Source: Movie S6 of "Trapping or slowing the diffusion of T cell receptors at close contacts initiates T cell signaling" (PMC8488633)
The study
The authors place human T cells on glass-supported lipid bilayers that stand in for the surface of an antigen-presenting cell. They attach different Fab- or peptide/MHC-based adducts to the T cell receptor (TCR) and test how each affects the receptor's position and mobility at the contact, and signalling.

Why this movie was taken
It is one of three live recordings, one per Fab adduct, of cells landing on the bilayer. Here Jurkat T cells carry UFab, a short (about 7 nm) Fab of the anti-CD3ε antibody UCHT1 that is not tethered to the bilayer. Three panels show the same field, imaged at the cell/bilayer interface. Left, green: TCR, seen through TMR-labelled UFab. Middle, blue: Alexa 488-CD58 on the bilayer, the ligand of the T cell adhesion protein CD2; its accumulation is used to mark close contacts. Right, red: Alexa 647-ICAM-1, also on the bilayer. Channels are bleach corrected. The clock (min:s) runs from 00:00 to 19:56; the legend gives 0.5 Hz. Scale bar 5 µm.

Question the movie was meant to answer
How are TCR, CD58 and ICAM-1 distributed at the interface as a UFab-treated cell meets the bilayer, and does this change over time?

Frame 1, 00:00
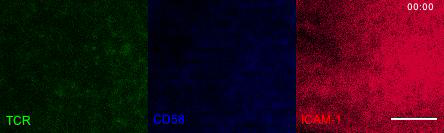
The bilayer is still waiting for its T cell: UFab-labelled TCR gives only faint, scattered signal with no cell footprint, CD58 is dim and ungathered, and ICAM-1 covers the whole field without a patterned hole or ring (its one-sided brightness is probably uneven illumination).

The bilayer stands in for an antigen-presenting cell, with CD58 and ICAM-1 presumably free to diffuse until a receptor holds them. From other work, CD2 binding CD58 pulls the membranes to about 13-15 nm, close to the span of a TCR bound to peptide/MHC, whereas LFA-1 binding ICAM-1 holds them roughly 40 nm apart. Large phosphatases such as CD45 tend to be squeezed out of the close contacts, which favours phosphorylation of the TCR by Lck. CD58 accumulation therefore reports where the Jurkat cell has come close.

UFab rides on CD3ε and has no partner on the bilayer, so it cannot anchor the TCR there. At about 7 nm, it adds height to the receptor but should still fit in a CD2-sized gap. The test is whether the TCR, free of any bilayer ligand, enters CD58-rich close contacts, is excluded from them, or spreads evenly, and whether that arrangement holds as the contact matures.

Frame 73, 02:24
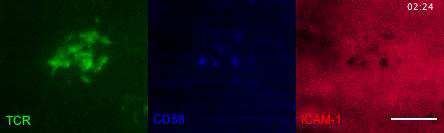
The Jurkat cell has landed and is turning scattered touches into a contact. TCR-bearing fingers, probably microvilli or small folds, first press against the bilayer between about 01:14 and 01:20. They multiply, and by 02:24 they have largely merged into an uneven patch about 7 µm wide.

CD58 gathers only after touchdown. It becomes distinct at the first touch site by about 01:36, roughly 20 s after the TCR-bearing membrane arrives there, and now forms several discrete spots. The lag fits CD58 having to diffuse in and be trapped, presumably by CD2. ICAM-1 is depleted at matching positions, as expected if the gap there is too narrow or crowded for it. No ICAM-1 enrichment is evident, so there is no sign yet of substantial LFA-1 binding.

UFab-labelled TCR is about 1.4 times brighter over the CD58 spots than just around them, and also extends well beyond them, so the untethered receptor is not excluded from these young close contacts. Membrane proximity and folding may raise its signal too, so brightness alone does not prove that TCR has accumulated.

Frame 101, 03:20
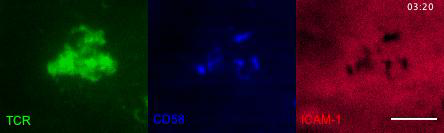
The Jurkat cell is now tightening and flattening its contact more than widening it. The gaps between the TCR-bearing fingers fill in, mostly by 03:02, leaving a nearly continuous lower band, a dimmer upper lobe and a footprint only slightly wider, at about 7.5 µm.

CD58 grows mainly from spots already seeded. The upper one, barely visible at 02:24, becomes a bright streak, and the others broaden into short bars. This fits CD2 trapping diffusing CD58 while each bond makes the next easier by holding the membranes close. ICAM-1 holes deepen and lengthen in step. A curved TCR edge below the patch later gains faint CD58, suggesting close contact follows membrane touchdown there.

TCR covers the CD58 zones and the space between, but it is about 1.4 times brighter over CD58 than in the membrane just around it, and every distinct CD58 spot has more TCR signal than its surroundings. Over the bright upper streak it is only moderate, so the amount of TCR does not scale with the amount of CD58. The receptor is therefore admitted and probably somewhat favoured in close contacts, although membrane held nearer the bilayer could also look brighter. ICAM-1 enrichment remains absent.

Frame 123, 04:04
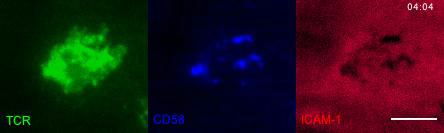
The Jurkat cell switches from filling in its contact to spreading it. From about 03:42 the TCR-bearing edge advances on both flanks and below, widening the footprint to roughly 9 µm, probably by actin-driven protrusion. From 03:50 TCR dims in interior patches inside a brighter rim. These patches lack strong CD58, so they more likely reflect membrane lifting or TCR moving outward than exclusion from close contacts.

Close contacts are being remodelled as well as added. The left pair of CD58 accumulations becomes an oblique bar, then a compact spot near the advancing edge, and ICAM-1 partly refills the inner part. On the opposite side, the two CD58 bars draw together and their ICAM-1 holes nearly join. Weakly held bonds are probably dissolving at one place while others form or are carried elsewhere by membrane or cytoskeletal movement.

TCR is still about 1.3 times brighter over CD58 than just around it, and all distinct CD58 spots exceed their surroundings, though the most ICAM-1-depleted upper streak carries only moderate TCR. The brightest TCR reaches the display ceiling here, so true differences may be larger. ICAM-1 enrichment is still not evident.

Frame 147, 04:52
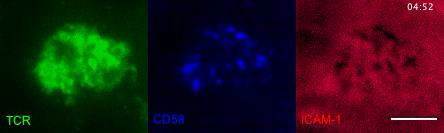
The Jurkat cell keeps spreading, and its few dense close contacts break up into many smaller ones. The footprint widens from about 9 to 11 µm and becomes rounder as thin membrane fills the indentation at the upper left. CD58 changes slowly until about 04:20. The left cluster then elongates and splits by 04:36, the opposite pair separates, and the upper streak becomes a chain of spots by 04:52. ICAM-1's few large holes likewise become a dozen or so small ones, so the CD2-sized gaps themselves are being redistributed. The outer clusters travel outward at about 8 nm/s on average as the edge advances, so outward membrane movement, probably actin-driven, is likely pulling them apart while new touchdowns seed others.

TCR is about 1.2-1.3 times brighter over CD58 spots than just around them, but is also bright between them. Its dim zones shift: the lower interior partly refills while a larger one opens behind the upper-left edge, where CD58 is sparse. That again argues against CD58-driven exclusion; newly spread, loosely apposed membrane is likelier. No ICAM-1 enrichment is evident.

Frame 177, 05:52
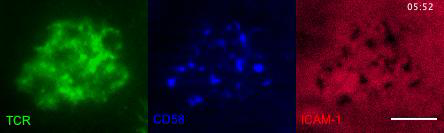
The Jurkat cell keeps spreading, to about 12 µm, and its contact resolves into discrete islands. As the left flank advances, its CD58 bar stretches until about 05:22, then breaks into a row of compact spots by 05:42, each with its own ICAM-1 hole. This probably reflects CD2-CD58 bonds condensing into small islands while actin-driven membrane movement separates them. The left islands stop moving outward at about 05:45.

TCR now forms a coarse network around dim pockets, including one newly opened near the upper-right edge, and compact TCR spots stand out within it by about 05:50. About half of them sit on CD58, which covers only a fifth of the footprint, and nearly every CD58 spot has TCR above its surroundings, typically by 1.4-fold. They resemble TCR microclusters, although the bilayer carries nothing for UFab or the TCR to bind. Slower receptor diffusion inside close contacts, signalling-driven clustering or closer membrane apposition could each produce them. The pockets mostly lack strong CD58, so they look like loosely apposed membrane rather than exclusion.

Behind the left row, ICAM-1 brightens from about 05:12. Once the uneven illumination is allowed for, it mainly returns to the level of the bilayer just outside the cell, so LFA-1 binding is not established.

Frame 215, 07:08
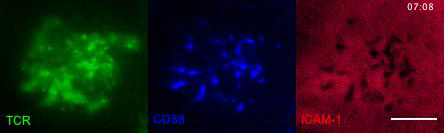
The Jurkat cell stops spreading evenly and starts drawing its receptors inward. The pocket at its upper-right edge opens outward between 06:04 and 06:30. Its rim becomes a TCR-bearing finger whose bright tip has faint CD58 by 07:08, while the flank below retracts and narrows the main footprint from about 12 to 10.5 µm.

Close contacts now move toward the centre. The lower CD58 cluster shifts roughly 1 µm inward and stretches into a radial streak. The left islands hold still until about 06:40, then elongate and set off inward, and those on the retracting side crowd into a tighter group. ICAM-1 holes follow. Retrograde actin flow pulling on CD2 would explain this, though whole-membrane retraction could contribute.

TCR travels with them: several left CD58 islands carry a TCR spot that moves alongside, and by about 07:00 some 70% of compact TCR spots lie on CD58, which covers a quarter of the footprint. The thick central TCR band fragments from 06:30 around a brief dim pocket near CD58 spots, but across the contact nearly every CD58 spot has TCR above its surroundings, by about 1.35-fold, so exclusion is not the rule. TCR is also bright along the CD58-poor lower band. ICAM-1 forms no ring.

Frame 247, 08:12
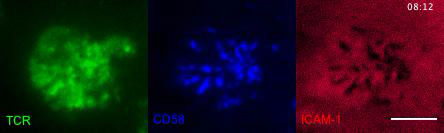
The Jurkat cell now draws its contact together, and its close contacts turn into inward-pointing streaks. The left CD58 islands travel about 1.4-1.7 µm toward the centre, at roughly 20-25 nm/s, and line up radially, with their ICAM-1 holes following. The TCR edge beside them retracts only about 0.4-0.6 µm, so the islands move through the contact faster than its border shrinks. That favours centripetal actin flow dragging CD2-CD58 clusters over simple contraction of the whole membrane. In other Jurkat contacts, actin itself flows at about 90 nm/s on average (PMC2912367), so the coupling here would have to slip. Farther down the left side the edge withdraws more, by about 1 µm, and the main footprint narrows to about 9.5 µm, while the upper-left lobe becomes smooth and rounded, mostly after 07:50.

On the opposite side, CD58 spots merge into a denser group and the ICAM-1 holes nearly fuse. The compact lower CD58 spot instead blurs into a faint patch by 07:50, probably as bonds there loosen.

TCR streaks lie over the CD58 streaks and move inward with them. Almost 90% of compact TCR spots now sit on CD58, which occupies about 40% of the footprint, and TCR is about 1.4 times brighter over CD58 than around it. UFab-bound TCR therefore joins the central gathering instead of being left behind. ICAM-1 still forms no ring.

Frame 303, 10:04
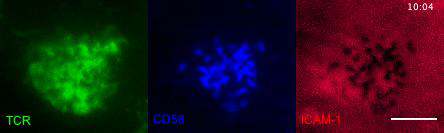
The Jurkat cell now gathers its separate close contacts into a connected central mesh. From about 08:50 the left CD58 streaks shorten, shift inward by roughly 0.5-1 µm and cross-link, nearly joining the opposite group by 10:04; ICAM-1 holes crowd in step. The left TCR edge barely moves, which again favours centripetal actin flow dragging CD2-CD58 clusters over contraction of the whole membrane. One new CD58 spot near that edge creeps in by only about 0.4 µm, so transport is uneven.

Meanwhile the upper-left lobe withdraws, mostly after 08:50, leaving wispy TCR-bearing extensions, while the finger on the opposite side blends into the main contact.

TCR moves inward with the close contacts, at about 5 nm/s on average in the outer contact compared with 6 for CD58, and stays about 1.3-1.4 times brighter over CD58 than just around it. It is also bright lower down, where CD58 is sparser, so close contact is not the only thing that sets its level. ICAM-1 brightens beneath the left and lower-left flank, but the bilayer just outside the edge brightens nearly as much, so LFA-1 binding there remains doubtful.

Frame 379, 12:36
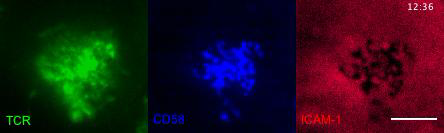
The Jurkat cell compacts its close contacts further while its lower-left edge retracts. CD58 fills gaps in the mesh, mostly from 10:54 to 12:10, as ICAM-1 holes crowd into a connected group. Inward transport slows to about 3 nm/s in the outer contact. The isolated left CD58 spot dims to about half by 11:24 but persists, and moves roughly 0.9 µm inward with its ICAM-1 hole to the rim of the mesh, so this close contact is carried in as a unit while it loses CD2-CD58 bonds. Because the left TCR edge also withdraws by about 1 µm, edge contraction probably now contributes alongside actin flow.

Retraction leaves a TCR-bearing tail below, with a compact CD58 spot near its tip, a fainter one beside it and weak ICAM-1 holes. The brighter ICAM-1 on the left becomes more diffuse and less clearly matched to the footprint, weakening any case for LFA-1 binding there.

TCR's brightest area shifts from the lower contact into the mesh, mainly by 12:10. The CD58 zones, about 31% of the footprint, now hold about 44% of the TCR signal, although the CD58-poor tail is also bright and the lower-right CD58 clusters carry less TCR than the rest. The untethered receptor is thus moderately concentrated with the close contacts, unless tighter apposition or folding accounts for the extra signal.

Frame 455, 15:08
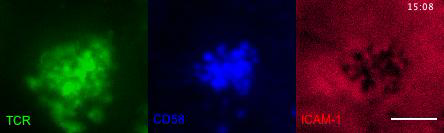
The Jurkat cell holds its central close contacts nearly steady while pushing membrane out again below them. The CD58 mesh and its ICAM-1 holes rearrange locally but keep their position and a width of about 6-7 µm, and inward movement falls to 1-2 nm/s, so gathering has largely stalled. The smoother look after about 14:50 is probably focus drift, since detail softens abruptly in all channels, not further fusion of clusters.

The narrow tail partly separates from the main contact around 13:02-13:26, but from about 13:05 TCR-bearing membrane also refills its left side, and the lobe below roughly doubles in area by 14:48, probably by renewed actin-driven protrusion. The tail's compact CD58 spot travels outward with it by about 1.3 µm, and a fainter neighbour brightens until about 14:24 under a small TCR spot. Retraction was therefore temporary.

TCR gains a second bright patch at the mesh's lower-left edge, mainly by 13:52, over CD58 and an ICAM-1 hole. Other CD58 clusters carry less TCR in absolute terms, but most still exceed the membrane just around them, so the untethered receptor stays with the close contacts without scaling with CD58. ICAM-1 still forms no ring.

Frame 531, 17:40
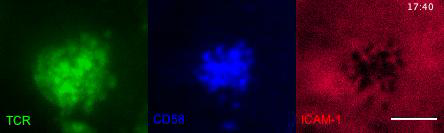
The Jurkat cell rounds off its main contact while tightening the CD58 mesh only a little. The lower lobe proves short-lived: its link to the main contact fades by 15:58, leaving a smooth lower edge and a separate TCR-bearing remnant. The pointed lower-left edge then withdraws by about 0.7 µm, mostly by 16:50. Local retraction or peeling, probably after protrusion loses support, would explain both.

The CD58 mesh narrows from about 6.8 to 6 µm, with ICAM-1 holes crowding in step, but its area falls by under 10% and its contents hardly move. The clusters stay blurred for most of the interval, with only partial recovery around 17:00, so apparent fusion cannot be read as biology. A compact CD58 spot below the mesh moves inward by about 1 µm under a small TCR spot, again fitting actin flow or membrane contraction.

The bright TCR band breaks into patches from 15:58, while another strengthens on the mesh's left side. These overlie CD58, and CD58 zones remain about 1.4 times brighter in TCR than their surroundings, but TCR is only moderate over the lower-right clusters, so receptor and CD58 levels vary independently within the mesh. ICAM-1's brighter left patch straddles the cell edge and still forms no ring.

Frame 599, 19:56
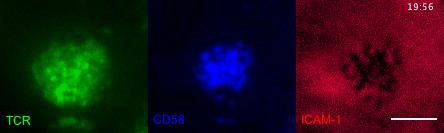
The Jurkat cell has settled into a nearly steady contact. The CD58 mesh keeps its position and a width of about 6 µm inside a roughly 8 µm TCR footprint, and no net inward movement remains, so gathering has stopped while bonds probably still exchange locally. The finer clusters and sharper ICAM-1 holes at 18:48, softer again by 19:56, mostly reflect focus. They still show that the mesh is many small close contacts, not one fused plaque. Small TCR-bearing projections at the upper-right and lower-right edges fade, and the remnant below thins, probably through continued retraction.

TCR gathers into an arc around a dim pocket at the lower edge, clear from 18:02 to the end. CD58 is weak in most of the pocket, so membrane lifting or folding is likelier than exclusion, but a compact CD58 spot at its border carries only moderate TCR, so local exclusion there cannot be dismissed. TCR remains uneven, brighter over the mesh's left half and moderate over its right. After 20 minutes, CD58 zones are still about 1.3 times brighter in TCR than their surroundings, so the untethered receptor remains with the close contacts, only loosely matched to CD58 amount. ICAM-1 has formed no ring.

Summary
The Jurkat cell turns scattered touches into close contacts by trapping diffusing CD58, presumably with CD2, then draws those contacts and its UFab-labelled TCR to the centre, although TCR has no bilayer ligand. Before landing (00:00), CD58 is ungathered. TCR-bearing fingers touch down from about 01:15, and CD58 spots follow roughly 20 s later over matching ICAM-1 holes, as expected if the gap is too narrow or crowded for ICAM-1.

The cell spreads from about 7.5 µm at 03:20 to 12 µm at 05:52, probably by actin-driven protrusion, and its few dense CD58 clusters move outward and break into many. Compact TCR spots stand out by about 05:50. Movement then turns inward: CD58 clusters, ICAM-1 holes and TCR spots travel together, fastest around 07:10-08:12, and by 10:04 the clusters form a connected mesh. Flow fades by 12:36 and has stopped by the end, when a CD58 mesh about 6 µm wide sits inside a TCR footprint of about 8 µm.

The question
CD58 starts as a few spots (04:04), splits into many (07:08) and gathers into a central mesh (12:36, 19:56). ICAM-1 is depleted in a near-complementary pattern throughout. It forms no ring, and brighter ICAM-1 beneath the left flank barely exceeds the neighbouring bilayer. TCR covers CD58-rich and CD58-poor areas, but from 02:24 to 19:56 it averages about 1.2-1.5 times brighter over CD58 than in the membrane just around it, and at nearly every sampled time over 90% of distinct CD58 spots exceed their surroundings. UFab-bound TCR is therefore admitted to close contacts, somewhat concentrated there and carried inward with them. In the paper's UFabRO recording the same comparison falls from about 0.9 to 0.6 as CD58 accumulates, as expected for exclusion. TCR does not scale with CD58: late in the movie it is brighter over one half of the mesh.

The movie answers clearly for CD58 and ICAM-1, and for TCR it rules out general exclusion. It cannot say how much of the TCR excess is receptor density, because closer or folded membrane can also look brighter and there is no membrane marker. This is one cell, and signalling is not reported.

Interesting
1. Close contacts and TCR gather centrally with no TCR ligand on the bilayer (06:40-12:36). Left CD58 islands moved 1.4-1.7 µm at 20-25 nm/s while the nearby edge retracted only 0.4-0.6 µm (07:08-08:12), which favours actin flow over simple contraction. Actin flow in other Jurkat contacts averages about 90 nm/s (PMC2912367), so coupling would slip. I am confident of the movement, less so of its cause. Imaging F-actin, inhibiting Arp2/3 or myosin II, and using CD2 without its cytoplasmic tail would test it.

2. Untethered TCR forms compact spots that lie increasingly on CD58: about half at 05:48, almost 90% at 08:12. CD58 area also grows, but only from about 20 to 40%. TCR may diffuse more slowly inside close contacts, or signalling may assemble microclusters. I am confident of the overlap and unsure of the cause. A membrane dye, single-receptor tracking and Src-kinase inhibition would separate these.

3. The mesh stays a set of small contacts instead of fusing (12:36; sharp again at 18:48). Trapped glycocalyx or actin-linked membrane might keep them apart. I am moderately sure of the structure, because focus is soft from about 14:50 to 18:30, and unsure of the reason. Interference imaging of membrane height, CD45 labelling and enzymatic glycocalyx trimming could test it.

